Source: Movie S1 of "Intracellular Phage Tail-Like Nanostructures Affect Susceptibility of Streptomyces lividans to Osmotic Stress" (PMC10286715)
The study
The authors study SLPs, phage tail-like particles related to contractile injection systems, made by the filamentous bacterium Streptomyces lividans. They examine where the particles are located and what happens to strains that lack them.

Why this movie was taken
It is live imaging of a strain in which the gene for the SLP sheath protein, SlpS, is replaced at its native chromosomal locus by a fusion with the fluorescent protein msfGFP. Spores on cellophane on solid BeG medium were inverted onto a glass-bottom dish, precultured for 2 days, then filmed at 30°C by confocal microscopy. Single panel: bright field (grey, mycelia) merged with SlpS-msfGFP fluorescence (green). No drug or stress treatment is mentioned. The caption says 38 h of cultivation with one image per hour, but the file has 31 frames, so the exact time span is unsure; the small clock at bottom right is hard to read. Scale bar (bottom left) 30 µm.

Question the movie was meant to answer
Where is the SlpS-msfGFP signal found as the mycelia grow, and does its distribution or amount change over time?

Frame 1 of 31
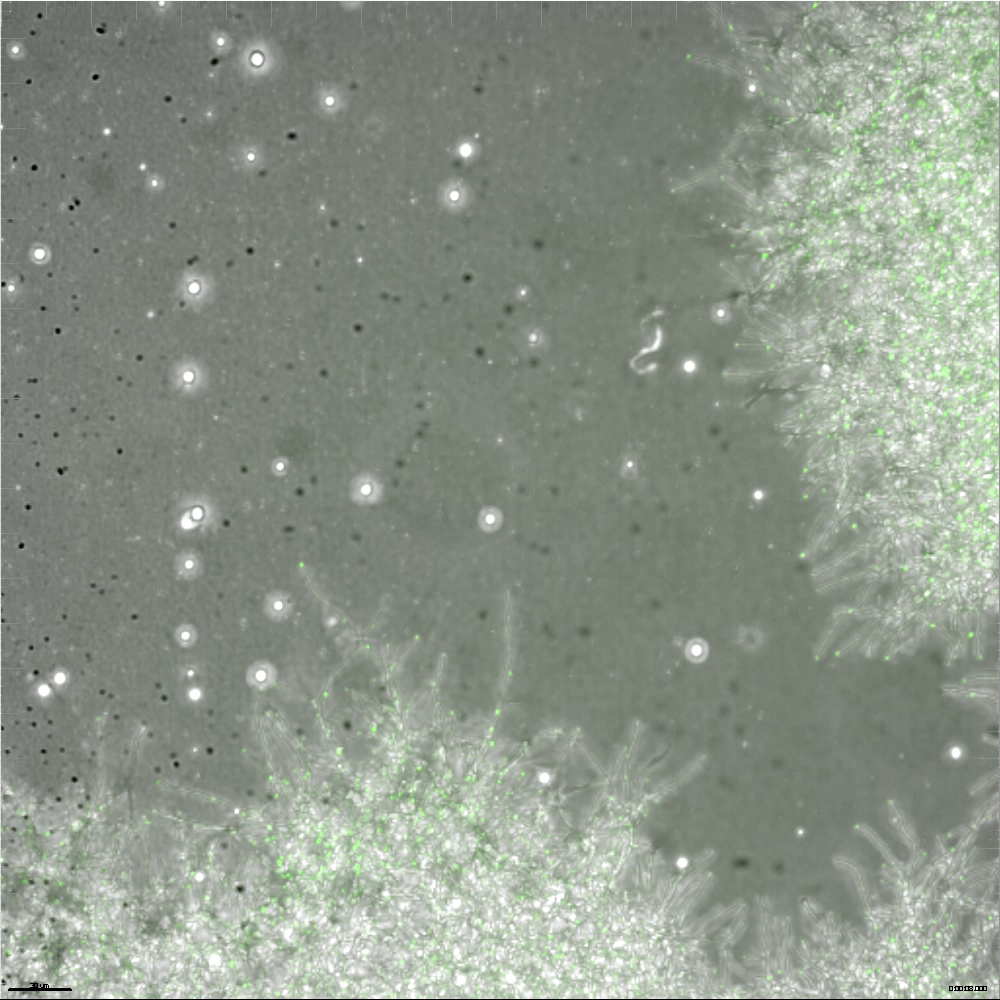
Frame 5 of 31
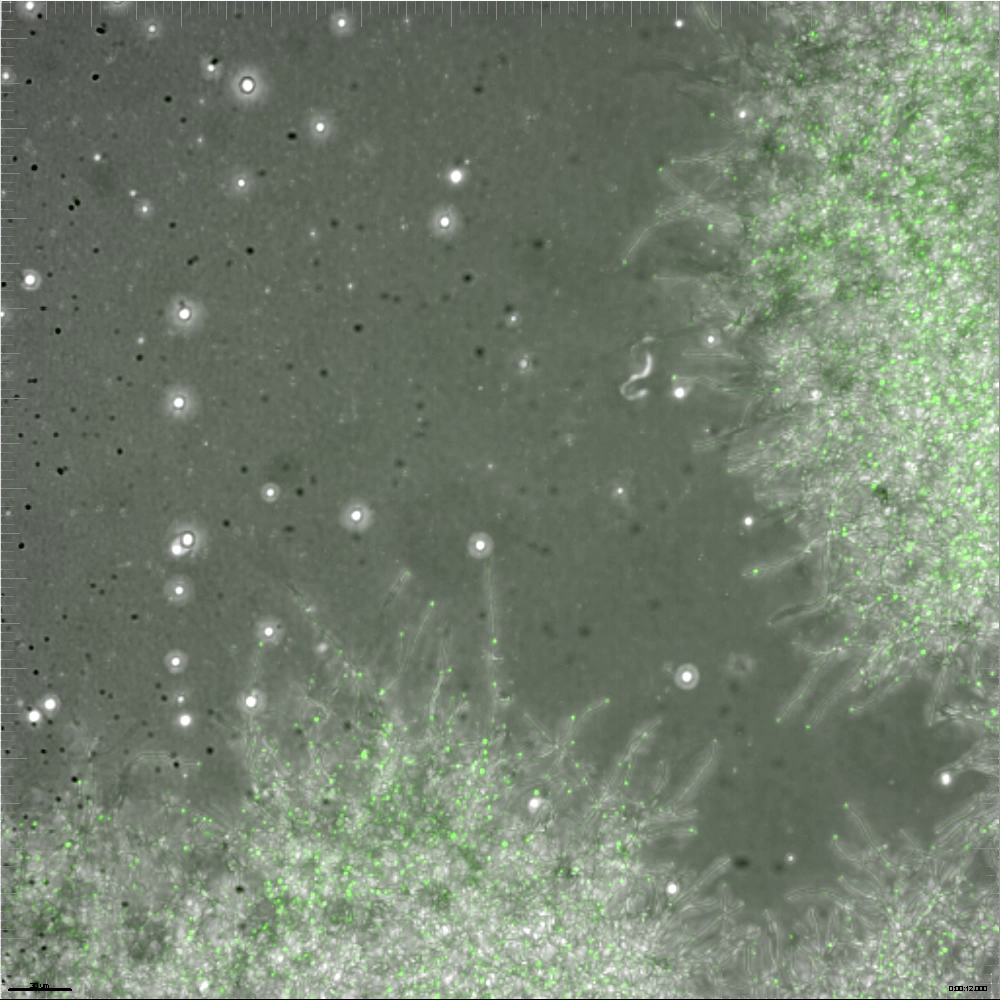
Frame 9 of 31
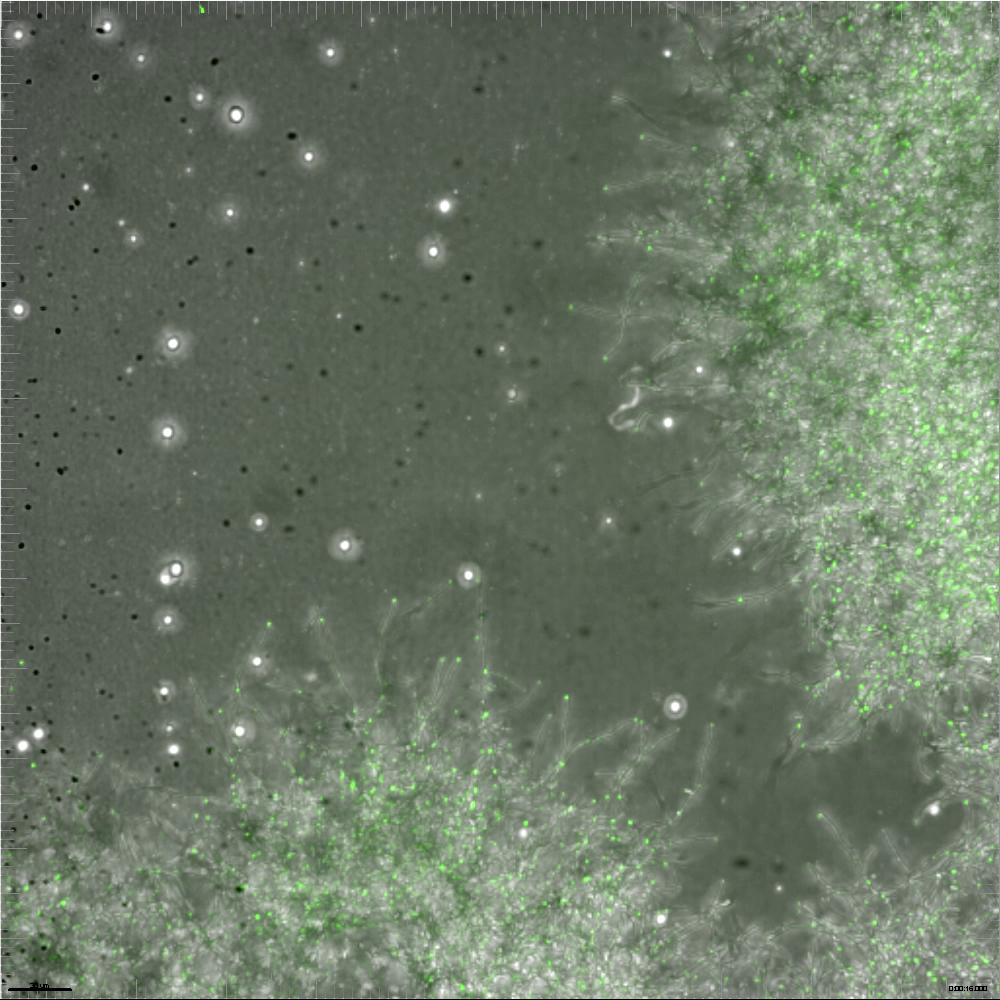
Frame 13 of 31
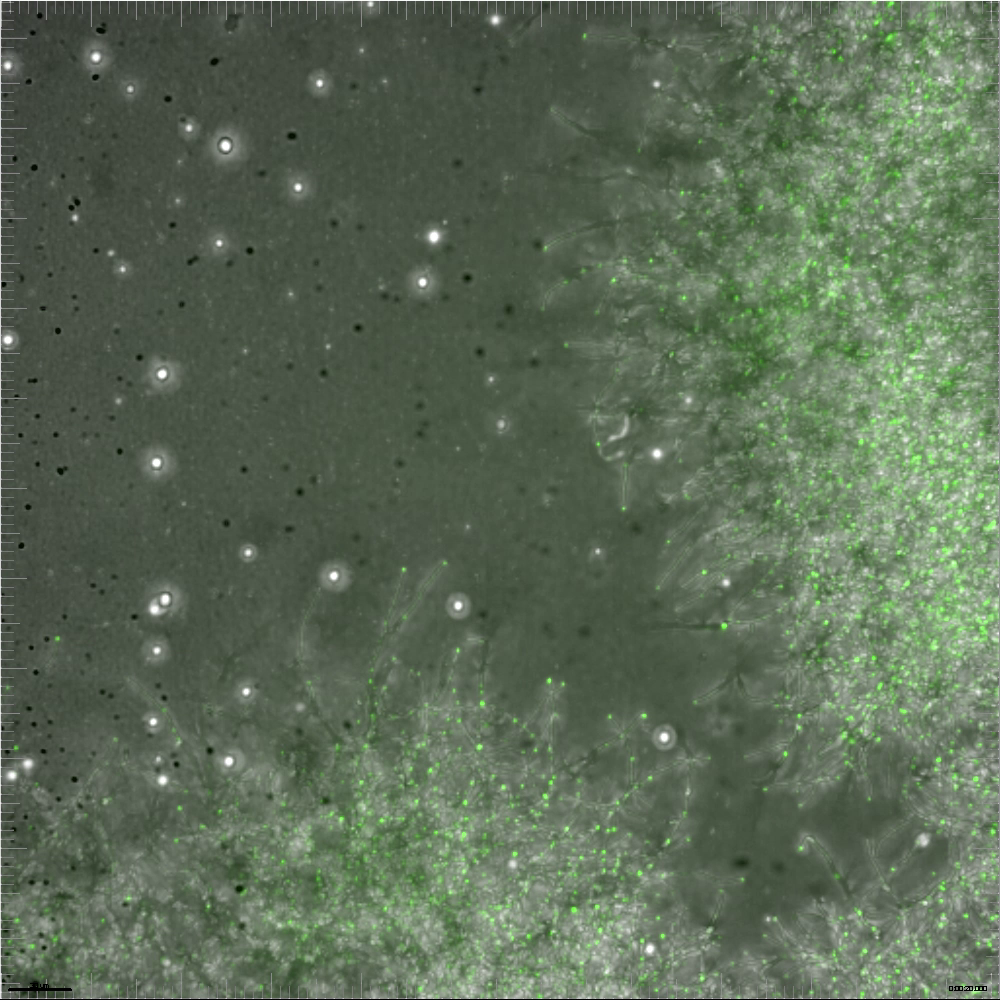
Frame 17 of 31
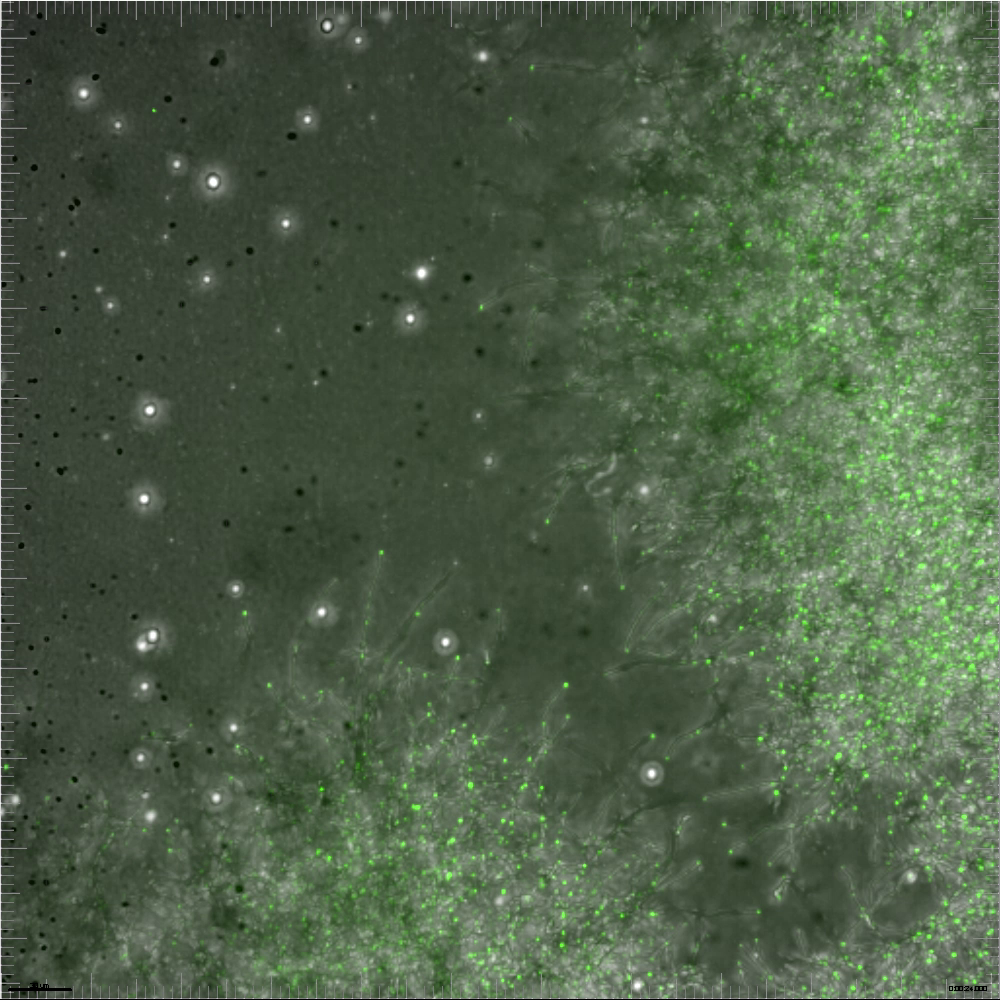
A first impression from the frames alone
One focus switches from riding the tip to parking, and the new apical stretch shows no bright replacement. Seen: the focus moves with the apex up to about frame 4, lies just behind it at frame 5, then stays almost fixed relative to stationary marks in the medium (about 7 µm creep) while the apex grows to tens of µm ahead. No clear bright focus re-forms at that apex. Inference: release from the apex is a discrete event within one or two frames, and an apical focus is neither required for extension nor quickly regenerated. Possible triggers are tethering, septum formation behind the focus, or growth into a size that jams in the cytoplasm.

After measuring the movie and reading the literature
One phage-tail protein spot dropped by growing tip
In one bacterial filament a bright spot of phage-tail-like sheath protein rode the growing tip, slowed over about three hours and stayed behind; most riding spots followed in the movie did not do this, and the seeming lack of a new tip spot is partly because the new stretch grew out of focus.

Streptomyces hyphae lengthen only at their tips, so anything inside must travel with the apex or fall behind. The first reader saw one SlpS-msfGFP focus change from the first behaviour to the second.

What cannot be tested comes first. The movie has hourly images, one focal plane and no DivIVA, DNA or membrane label, so the trigger and the mechanism are untested. The clear event is one hypha. A search for repeats went against a general behaviour: of 40 tracked riding foci, 36 were still moving when their tracks ended, 3 were intermediate and 1, in a crowded area, stopped. The tracker favours continued motion, so this is not a release rate.

In that hypha the change is real. With drift removed using beads, the focus sits at the apex in frames 1-2, lags 5-6 px in frames 3-4, 13 px at frame 5, 20 px at frame 6 and about 110 px at frame 18. After frame 5 it creeps about 12 px along the hypha in 14 hours, with some sideways wander. Tip and focus are both sharp while they separate. The slowing is spread over frames 2-6, so a single discrete release is not shown.

The missing replacement is only partly observable. At frames 5-6 the apex is in focus and has no spot above noise-level background. From frame 7 the new stretch turns dark in bright field: it has left the focal plane, starting just ahead of the parked focus. A neighbouring hypha is a control: its tip focus is absent while dark or blurred (frames 6-10) and present at frame 11. When our apex is sharp again at frames 15-16 it carries a weak moving spot, and two brighter foci lie on the new stretch. At frames 17-18 the tip spot does not exceed background maxima.

Two hyphae extend without a bright visible tip focus, this one and a vertical one in frames 1-4. That agrees with the paper's normal extension without SlpS. Distances are uncertain two-fold because the movie bar and Fig. 1D disagree.

The best reading is a large SLP cluster that lost its tip association in this hypha and was left in place. Polarisome splitting and chromosomes left behind are precedents that cannot be separated from it here. The nearest paper calls tagged particles largely static or short-range movers. The source prints this hypha in Fig. 1D with the focus already behind the tip, without comment in the text read. This is a single modest example of dropped tip cargo.

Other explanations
1) Focal-plane artefact for the missing replacement: contrast inversion at f7-f14, and the neighbour's tip focus vanishes and returns likewise (1 control hypha). About 85% that it accounts for much of the absence after f7. It does not explain the lag at f3-f6, or the focus-free sharp tip at f5-f6.
2) Polarisome (DivIVA) splitting with SLPs riding on it: about 10%. For: SlpS foci overlap DivIVA 63.9% and Scy 71.1%; split-off DivIVA foci stay fixed and brighten. Against: there the tip always keeps a large focus; no clear branch seen at the parked site by f19.
3) Left behind with a tip-distal chromosome: about 10%; no DNA label.
4) Septum or local obstacle/bend: about 10%; no membrane label.
5) A different overlapping hypha or focus: about 5%; position, brightness and outline are continuous over f1-f6, but at hourly steps.
6) Stage drift: rejected by beads.

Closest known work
Nearest: PMC10066040 (passages opened): tagged CIS foci in growing S. coelicolor are scattered, 'largely static or displayed short-range movements', imaged every 5 min. Same: cytoplasmic sheath foci that stay put. Differs, and what is left as new: a focus riding the apex and then lost from it, in one hypha, plus many riding foci in this S. lividans movie; neither is in the passages read.
PMC3297577 (passages opened): DivIVA foci split off, stay fixed and grow. Differs: the tip keeps its focus and the left focus makes a branch.
PMC5157956 (passages opened): the first oriC keeps a constant distance to the tip, the tip-distal daughter stays behind. Differs: chromosome cargo with a ParAB anchor.
PMC12237407 (opened for time-lapse, foci, hyphal tip, static: no match). PMC10020575, PMC11126660 (keyword passages): nothing on focus motion in what was shown.
PMC10286715: source.

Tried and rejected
Repeat test: 40 riding tracks, 36 still moving at the end, 3 intermediate, 1 stopped; this goes against a general release behaviour, with tracker bias noted. Earlier crude rule: of 108 ever-mobile tracks among 223 long ones, 6 ride-to-park and 9 park-to-ride candidates. Strips of 5 of the 6 show crowded or ambiguous cases: #31 visibly swaps to another focus near f11-f12, #70 and #106 lie in dense areas, #155 and #197 slow but no clear growing tip ahead of them could be read. None is counted as a repeat. Six riders viewed: most stay at or near a leading end, and several meet crossing hyphae. Phase correlation gave the same drift direction with a slightly smaller total; beads were used. Four jumping bead tracks were discarded. A dark line reaching the parked focus around f16-f20 looks like another hypha arriving rather than a branch; this is an eye reading.

